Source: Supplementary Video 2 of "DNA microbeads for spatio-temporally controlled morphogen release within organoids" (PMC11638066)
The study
The authors make cell-sized DNA hydrogel microbeads, microinject them into retinal organoids grown from medaka fish embryonic cells, and use light to release cargo from them. Here the cargo is Wnt-surrogate, a Wnt agonist that binds outside cells, attached to the bead DNA through a light-cleavable group.

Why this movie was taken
It follows the cargo protein itself in a live organoid after UV-light-triggered release. The organoid is a small one (wild-type Cab strain, seeded with fewer cells so that the confocal laser can penetrate). Cyan is Wnt-surrogate tagged with the dye Alexa Fluor 647; no cell marker is shown. The dotted white line indicates the organoid's shape. Single panel; each frame is a confocal maximum projection of 10 slices 3 µm apart, despeckled to reduce noise. Frames are 5 min apart, with the printed clock running from 1 to 121 min. Scale bar 50 µm according to the video legend.

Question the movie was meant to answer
Where is the Wnt-surrogate signal within the organoid after release, and does its distribution change over about two hours?

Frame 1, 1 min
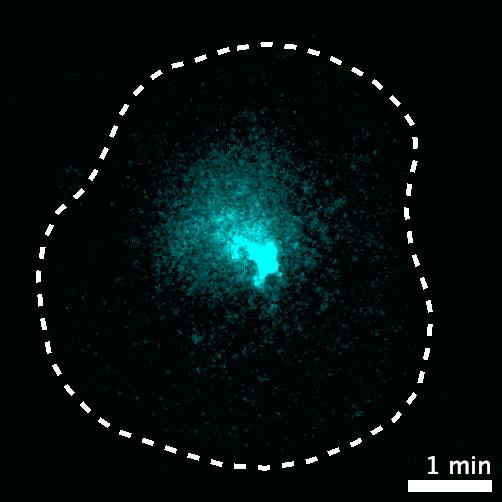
The system is a living medaka retinal organoid, a compact ball of embryonic neuroepithelial cells about 230 µm across, carrying a Wnt depot in its interior. Wnt-surrogate bridges Frizzled and LRP5/6 receptors on cell surfaces and so switches on β-catenin signalling; in retinal tissue, Wnt activity is known to favour pigmented epithelium over neural retina. Unlike native Wnts it carries no lipid, so once light cuts its link to the bead DNA it should move through the fluid between cells, slowed by receptor and matrix binding and removed by uptake. The movie asks how far that movement carries it.

At 1 min on the clock, the protein already forms a gradient. A dense, irregular deposit roughly 25 µm across sits near the centre, probably bead material still holding cargo, or protein pooled in the injection site. Around it, a fainter haze spans about 90 µm, fades with distance and leaves the outer tissue almost empty. The haze lies mostly to one side of the deposit, which suggests a lopsided source or an easier path, such as a cavity or the needle track. Without a pre-UV frame, I cannot tell how much of it spread before this moment, and the label cannot distinguish free, receptor-bound or internalised protein.

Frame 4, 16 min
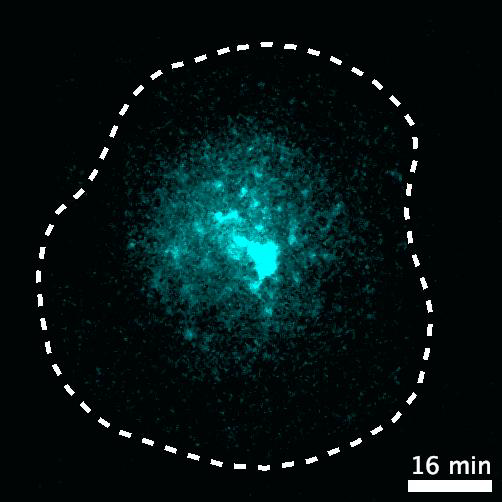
The depot is feeding Wnt-surrogate into the tissue, where it spreads outward while part of it becomes concentrated in discrete spots. Over 15 minutes the signal in the imaged tissue grows by about half, and the haze widens from roughly 100 to about 130 µm. Its edge advances about 15–25 µm on the side of the deposit that was nearly empty and about 10 µm on the other, so the early lopsidedness was not a lasting barrier. The outer rim stays almost bare. This pace implies an effective diffusivity of only about 0.1–0.2 µm²/s, against tens for a free protein of this size, so receptor or matrix binding probably holds it back, though a faint, fast fraction may go undetected.

Near the source, the smooth haze becomes patchy from 6 min, and by 16 min it contains bright spots a few micrometres across. Cells may be clustering the ligand at their surfaces and taking it up by endocytosis; protein pooling in gaps between cells, or bead fragments, could look similar. In zebrafish embryos, secreted signals are found more often in cavities between cells than in tight cell contacts [PMC9569377]. The central deposit barely changes, but its signal is saturated, so loss of cargo could be hidden.

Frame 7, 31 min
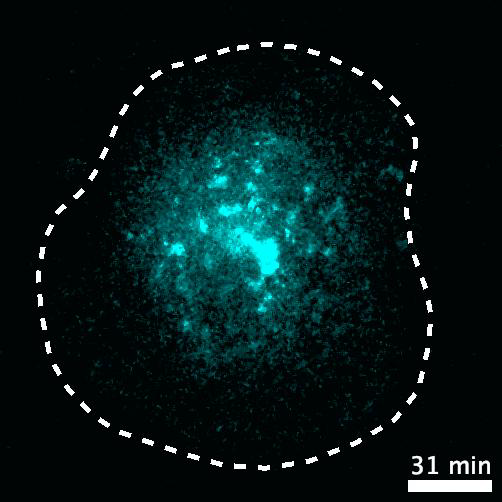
The tissue is drawing more of the released Wnt-surrogate into local hot spots, while outward spread slows but continues. The haze widens by another 15–20 µm, about 60% of the previous interval's gain, and total signal still rises by about a fifth, so the source is still supplying protein; most of the outer tissue stays nearly empty. Meanwhile spots nearly double in number and reach about 70 µm from the deposit, and they gain on the haze around them. Several, roughly 5–10 µm across, hold their positions for 10 minutes or more as they brighten, so protein is accumulating at fixed sites faster than it leaves.

That favours capture over passing fluctuations: probably cells clustering receptor-bound ligand and endocytosing it, with some perhaps scavenging it nonspecifically. Without a membrane marker, trapping in gaps between cells remains possible. Faint elongated patches near one flank of the organoid also become clearer, perhaps cells there binding protein.

The deposit's lower tail thins and breaks into small pieces, consistent with cargo loss or bead material breaking up, and its saturated core is slightly smaller.

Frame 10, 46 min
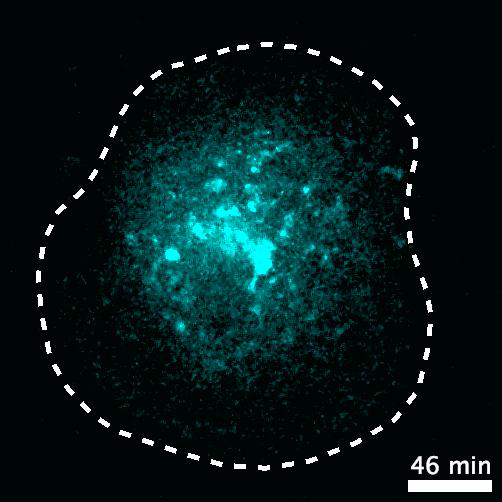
The depot is probably giving up cargo while the tissue around it goes on filling. The deposit's saturated core shrinks by about a quarter, as total signal in the tissue rises by about 15%; a turn or squeeze of the bead material could also shrink it. The haze widens by about 10 µm and becomes brighter between the spots, so protein is no longer shifting mainly into hot spots. The outer rim is still faint but slowly gaining, so binding and uptake slow the protein without stopping it.

One site about 50 µm from the deposit, already gathering at 31 min with faint satellites, becomes a compact, intense body about 8 µm across. That is roughly the size of one cell, so a single cell may be gathering the protein into endosomes or lysosomes, though a filled pocket between cells could look alike. Other spots fade or blur, so accumulation is not uniform.

Protein also builds up between the deposit and its neighbouring spots, forming a patchy arc, while tissue on the opposite side stays dim. The deposit and several spots on that side shift together by about 4 µm, but spots on the far side move only about 1 µm, so cells or tissue probably moved. The deposit's tail re-forms as a short strand, so its earlier fragmentation is weak evidence for cargo loss.

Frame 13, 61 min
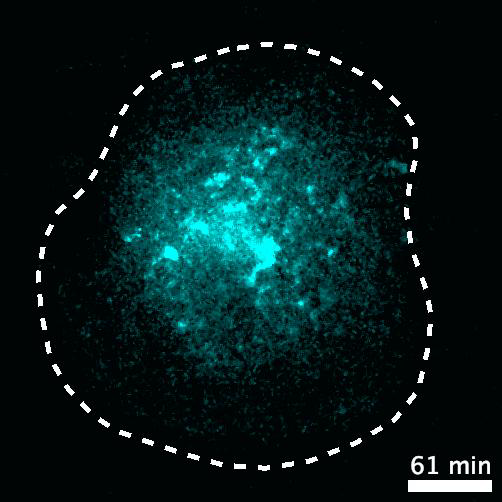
The organoid is still filling slowly from its centre, while cells or the spaces between them keep redistributing the released Wnt-surrogate locally. Total signal rises by about 10% and the haze widens by about 8 µm. The rim remains faint but gains about 30% over its earlier level, mostly on the side nearest the spots, so this is a slow advance and not a balance of supply and uptake. The dim tissue beside the deposit hardly changes, and so falls further behind its surroundings; protein may reach it less easily, bind there less, or be cleared faster.

The compact, cell-sized body stays bright and in place, which favours stable retention over a passing pool. If it is a cell, the dye may be in lysosomes and could outlast the protein it labels, so brightness need not mean active ligand. Elsewhere, one cluster brightens and stretches to about 13 µm, and nearby spots become a curved string, perhaps outlining cell borders or reflecting cell movement.

The deposit's tail thickens and stays joined to its core. The core's saturated area is about a third smaller than at 16 min, which fits gradual emptying, although what remains saturated cannot be measured.

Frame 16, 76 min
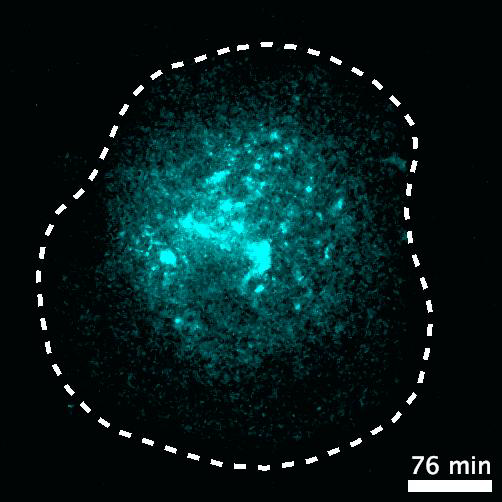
The depot continues to shrink as the organoid slowly fills, while the captured protein around it is sorted into finer, more separate sites. The deposit's saturated core loses about another third, and total signal elsewhere keeps rising, by about 7%. The haze widens only about 3–6 µm, but the faint rim gains about a fifth, so protein is still moving outward at low level. That pairing is what a slowly emptying source would give, although tissue movement could also change the core's outline.

Within the haze, the curved string of spots breaks into discrete puncta a few micrometres across, and fine puncta appear around the compact, cell-sized body. Cells are probably packaging surface-bound ligand into endosomes, although cell movement or changing gaps between cells could also separate the spots. The compact body has now persisted for at least 30 minutes, which supports stable retention.

The deposit's tail dims as a spot beside it brightens and persists. In between, protein briefly outlines a dark, cell-sized space, perhaps a cell that excludes it; the tail may be shedding cargo or simply rearranging. The depot and several spots shift by about 1–3 µm, small enough to be tissue or whole-organoid drift and not directed transport of protein.

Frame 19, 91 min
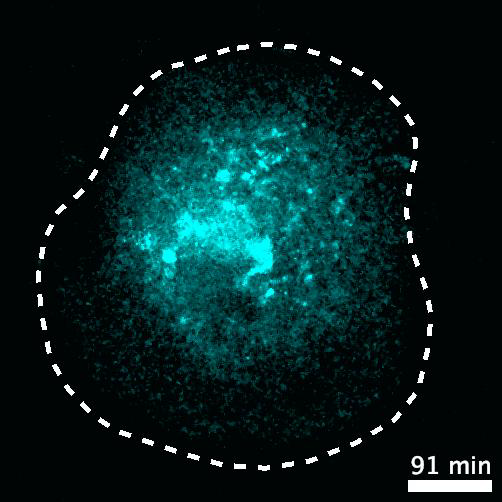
The organoid keeps filling with released Wnt-surrogate, and its outer tissue now clearly takes part. Total signal rises by about 12%, the haze widens by about 8 µm, and the faint signal within 25 µm of the edge grows by about a quarter, almost entirely on the flanks nearer the depot; the far flank stays nearly empty. Local capture and smoothing run side by side within this.

A streak of protein about 50 µm from the depot draws in over 10–15 minutes into a compact body roughly 8 µm across. The site had been a smaller, compact spot around 36–41 min before it stretched, so it changes shape in both directions. A single cell gathering ligand into endosomes or lysosomes could do this, as could a cell rounding up or a pocket between cells closing. The earlier cell-sized body has persisted for at least 45 minutes. Just outside it, scattered puncta collect into a loose cluster.

Nearer the depot, the patchy arc blurs into a more continuous bright zone, so the finer sorting noted at 76 min is not a one-way trend. Protein may still be seeping from the depot or redistributing between cells. The depot's tail retracts and then extends again, and its core does not shrink further, so part of its earlier change was probably rearrangement.

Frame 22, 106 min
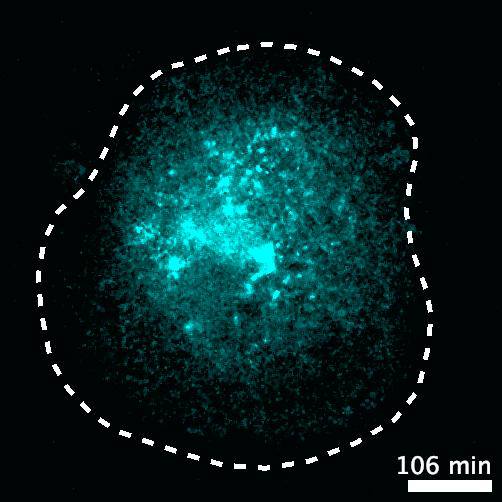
The tissue keeps rearranging its captured Wnt-surrogate locally while the slow filling continues. Total signal rises by about 6% and the haze widens about 5 µm. The faint signal near the edge gains about 15%, though the far flank remains nearly empty. The dim zone beside the deposit also brightens by about a tenth, so protein can reach it, late and slowly.

Both compact, cell-sized bodies lose their smooth, round outlines. One stretches, then splits into a looser group of smaller spots; the other becomes ragged but stays bright. A cell changing shape or fragmenting, or endosomes moving apart, could explain this, as could protein dispersing from a gap between cells, so roundness alone does not show storage in single cells. Beside the ragged body, the loose cluster of puncta persists and never becomes a compact body. Farther from the depot, short streaks give way to scattered puncta about 1–3 µm across, as expected if ligand is being packaged into endosomes, though the label cannot confirm uptake.

Spots on the side of the ragged body shift about 5–6 µm, the depot about 3.5 µm, and spots on the far side less than 2 µm. Whole-organoid drift would move them equally, so the tissue is probably deforming or turning. The depot's core and tail persist.

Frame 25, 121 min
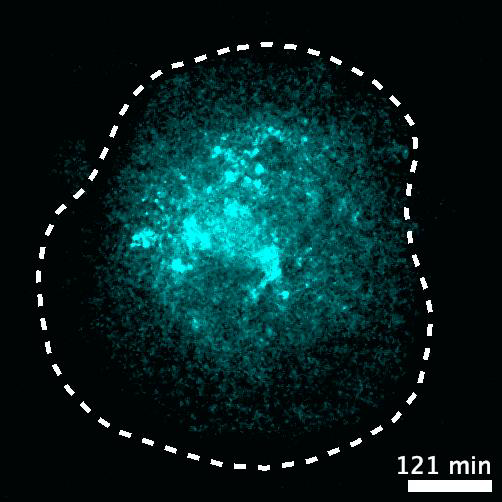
The organoid is still gaining Wnt-surrogate at two hours, while the captured protein regroups into fewer, coarser sites. Above the depot, many of the 1–3 µm puncta give way to blobs about 3–6 µm across, perhaps endosomes clustering or fusing, or cells moving together. The loose cluster at one flank of the signal, assembled from scattered puncta since about 76 min, brightens and gathers into a patch about 12 µm wide. It is a new site of accumulation next to the older cell-sized body, which shrinks but remains. Part of the arc condenses into a dense patch about 15 µm wide. So protein is collecting at some sites as it leaves or loosens at others.

The depot's saturated core narrows by about a third and looks less solid. Together with the continuing rise in tissue signal, of about 6%, this suggests cargo loss, although deformation or rotation could contribute.

Faint signal now reaches near the edge on most sides and is about a fifth stronger there than at 106 min, while one flank stays almost empty. Over two hours, total signal in the imaged tissue has roughly tripled. Wnt-surrogate spreads fastest early, goes on seeping outward, and remains centrally enriched and locally mobile; whether cells respond is not shown.

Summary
Wnt-surrogate, freed from bead DNA by light, should move between cells, bind Frizzled and LRP5/6 on their surfaces, and be slowed by that binding and cleared by uptake. At 1 min the organoid already holds a dense central deposit, probably bead-associated cargo, inside a lopsided haze about 90–100 µm wide. The haze reaches about 130 µm by 16 min, 140 µm by 31 min and 180 µm by 121 min. Spread slows but never stops: signal near the organoid's edge rises steadily through the two hours, on most sides, and total signal in the imaged tissue roughly triples. Meanwhile the deposit's saturated core shrinks by more than half, mainly between 16 and 76 min and again at the end, so it probably is the continuing supply, though protein from outside the imaged slices could add to it.

From 6 min, and clearly by 31 min, protein also gathers in fixed spots, probably where cells bind and internalise it. Spots stand out most at 31 min; afterwards the haze between them fills in. Two cell-sized bodies become compact and later loosen, and a separate flank cluster assembles from puncta between 76 and 121 min, so local capture is changeable.

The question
Partly answered. Wnt-surrogate is highest at and around the central deposit, falls off toward the edge, and does change over two hours. The 1 to 31 min frames show the fastest spread and the first strong spots. The 46 to 91 min frames show slower spread, a shrinking deposit and local rearrangement. The 121 min frame shows faint signal near much of the edge, with one flank still almost empty. In the companion movie of the bead DNA itself, the signal spreads across the interior within about 8 minutes and fades by more than half by 30 min; Wnt-surrogate moves far more slowly and keeps accumulating, which fits binding in the tissue, although cargo, release and organoid differ. The movie cannot show whether it is free, receptor-bound or internalised, how much was loose before UV, or whether cells respond. Saturation in the deposit hides part of its loss, and the projection hides depth.

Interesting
1. Bright spots gather mainly on one side of the deposit, although haze reaches both sides (16–121 min). Cells there may carry more receptor or take up more protein; the injection track could also trap it. Small medaka organoids form separate retinal and non-retinal domains [PMC8275126], so receptor levels could differ. The asymmetry is clear, its cause uncertain. A membrane marker, an endosome marker and a labelled non-binding protein would separate these.

2. Cell-sized bodies compact, loosen or shrink, and a new cluster gathers beside one of them (31–121 min). They could be cells sorting endosomes, cells changing shape or dying, or pockets of extracellular fluid; in the companion movie, released DNA forms similar-sized patches around dark cells. I am confident of the changes, not of the identity. Sparse membrane labelling with a cell-death dye, and an endocytosis block, would test this.

3. A dim zone beside the deposit barely brightens between 16 and 76 min while tissue around it fills, then gains slowly, and one flank stays almost empty to 121 min. Tight junctions, a lumen, low receptor levels or tissue outside the imaged depth could explain this. Confidence is low to moderate. Deeper imaging with junction and lumen markers and an inert tracer would help.

